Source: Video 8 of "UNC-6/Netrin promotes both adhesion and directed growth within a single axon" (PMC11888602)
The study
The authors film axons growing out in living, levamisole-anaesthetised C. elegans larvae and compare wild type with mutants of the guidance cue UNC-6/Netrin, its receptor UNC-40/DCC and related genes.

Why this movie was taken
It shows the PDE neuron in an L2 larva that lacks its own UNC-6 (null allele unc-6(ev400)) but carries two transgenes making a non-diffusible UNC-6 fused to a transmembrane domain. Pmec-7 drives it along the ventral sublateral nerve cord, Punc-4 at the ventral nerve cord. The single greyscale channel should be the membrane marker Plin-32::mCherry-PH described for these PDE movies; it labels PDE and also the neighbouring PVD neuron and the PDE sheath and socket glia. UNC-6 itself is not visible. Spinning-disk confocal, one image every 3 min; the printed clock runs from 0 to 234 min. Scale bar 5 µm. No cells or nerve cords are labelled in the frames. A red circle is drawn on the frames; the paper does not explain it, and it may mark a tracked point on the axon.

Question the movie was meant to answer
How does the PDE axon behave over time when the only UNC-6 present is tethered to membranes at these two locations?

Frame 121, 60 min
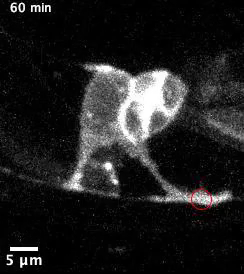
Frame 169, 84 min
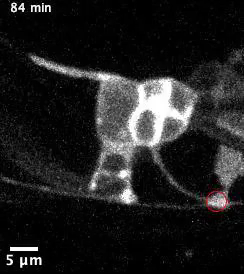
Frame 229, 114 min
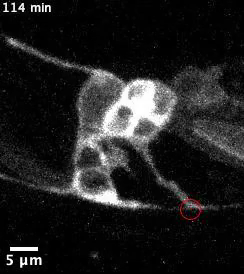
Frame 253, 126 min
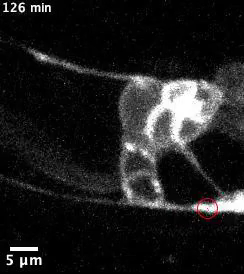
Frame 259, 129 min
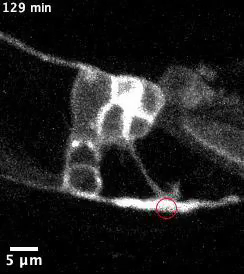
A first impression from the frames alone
The PDE junction slides out and back along the process, as if the axon unzips and rezips. Seen: the point where the shaft joins the process lies about 10 µm from the adjacent cell pair at 60 min, about 15 µm at 84-93 min, and about 10 µm again by 120-153 min. These are rough contact-sheet estimates. Measured from the soma, it moves out and back by a similar amount, and the shaft goes from long and bowed to short and straight. Because both references agree, whole-body tilt is a weaker explanation than the notes suggest. Inference: the shaft peels off while the growth cone protrudes toward the soma, then re-adheres after that protrusion collapses and the neighbour's growth cone passes. A balance between axon tension and axon-track adhesion would do this. If so, several µm of PDE lie hidden in the strip beyond the foot, which bears on PDE's final reach.

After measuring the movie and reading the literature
A young axon's foothold slides, then returns
In one living worm larva, the point where a growing nerve fibre meets its guiding track slid about 5 µm along the track and came back within an hour; the outward slide looks like peeling, but the return happened after the fibre had pulled back to its contact point, so simple re-sticking does not explain it and the cause is untested.

First, the limits. The tests that would show cause (a PDE-only label, removal of the neighbour, 3D stacks, tension) cannot be run on these files, and the proposed re-zipping came out against the one intensity test available. Everything below is one axon and one excursion.

The PDE axon grows down to a longitudinal tract, the ventral sublateral nerve cord, and normally pauses there. In this larva, whose only UNC-6 is membrane-bound, the place where the shaft meets the tract is not fixed. Measured just above the straightened tract, against the neighbouring cell pair, the shaft stood 10.0 µm away at 60 min, about 14 µm at 99-105 min and 9.8 µm at 123 min. The foot on the tract, by eye, gives 10.4, 15.6-17.2 and about 11 µm; the soma cluster gives the same direction of change. The path is uneven, but the excursion stands.

Outward, it looks like peeling. At 60 min a broad process lies along the tract; by 84-90 min its near part is a bowed free shaft ending in a small spot, while the far tip has withdrawn. By 102-108 min the tract beyond the foot is near bare-track brightness, though the same measurement sees the process clearly at 72 min. A long attached segment that could simply zip back was therefore not detected; a short remnant is possible, since ratios rise to about 2 on very low counts at 111-114 min.

The largest return step, 117 to 120 min, coincides with a bright process from the adjacent pair passing the foot. Later the tract is mostly brighter beyond the foot than before it, though not at 201 min. Renewed contact nearer the soma with new distal growth is the likeliest reading, but only about 45%. The return had already begun before the neighbour arrived, and the neighbour, or PVD, shares the label.

A similar slide with partial return appears by eye in 1 of 6 other animals, the unc-6 null of Video 1, with no neighbour visible; not in its wild-type partner or the unc-40 animal once its junction formed. The stable unc-40 foot, and the slide here despite tethered UNC-6, speak against a simple netrin-adhesion account.

The paper reports retraction, renewed probing and rescue, but no foot tracking that I found in Figs 1, 2, 5 and Fig 5 supplement 1. Shaft zippering is known in culture and the worm nerve ring. What remains new is a small descriptive case.

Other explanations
1. True unzip-rezip of one axon as proposed: outward half supported; return argued against by no detectable long distal PDE at 102-108 min, though a remnant below detection is not excluded. About 20% as stated.
2. Retraction of a tip anchor only: fits the return's first part (about 86 to 75 px, 105-117 min); does not by itself give the bright continuation beyond the foot after 138 min, unless that is all neighbour or PVD. About 20%.
3. Shaft pushed or crossed by the neighbouring axon, or projection overlap: timing of the largest step fits; the foot stays near its new place for over an hour afterwards. About 10%.
4. Body tilt, bending or drift: two references agree and a similar slide occurs in another animal. About 5%.
Overlapping caveat: PVD, whose axon follows PDE, could supply the late distal brightness; not separable with one shared label.

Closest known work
Nearest: PMC8843091 (opened at search passages): C. elegans AIB neurite zippers retrogradely and unzips in vivo through SYG-1/SYG-2 differential adhesion and tension. Same: shaft attachment moving in a living worm. Differs: embryo nerve ring, one-way relocation, molecules tested.
PMC5478281 (opened at search passages): mouse olfactory axons in culture zip and unzip by adhesion versus tension, vertex speed of order 1 µm/min; the return step here (about 2.6 µm in 3 min) is of that order. Differs: culture, shaft-shaft, forces measured.
PMC11888602 (source, opened): vSLNC adhesion, retraction and re-probing by PDE.
Left as new: only a measured transient out-and-back shift of one PDE foothold on the sublateral cord, with a similar case by eye in one unc-6 null; no new mechanism.

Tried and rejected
Automatic foot detection on the line fails once the neighbour saturates it, so I used the shaft crossing 14 px above; on-line positions are by eye. The distal/proximal intensity test for hidden PDE uses those hand positions. It detects the known distal process at 72 min (ratio 7); it gives 1.1-1.3 at 102-108 min, 2.2-2.3 at 111-114 min (27-28 vs 12-13 counts), 0.7-1.6 at 117-135 min (uninformative), 1.6-5.6 at 138-195 min, 1.6, 1.0 and 1.3 at 198, 201 and 204 min, then 1.9-3.4 at 207-222 min. Dropped: a link between foot mobility and weak netrin adhesion. The unc-40 receptor mutant kept a fixed foot and this larva slid despite tethered UNC-6 on the cord; counts are single animals.

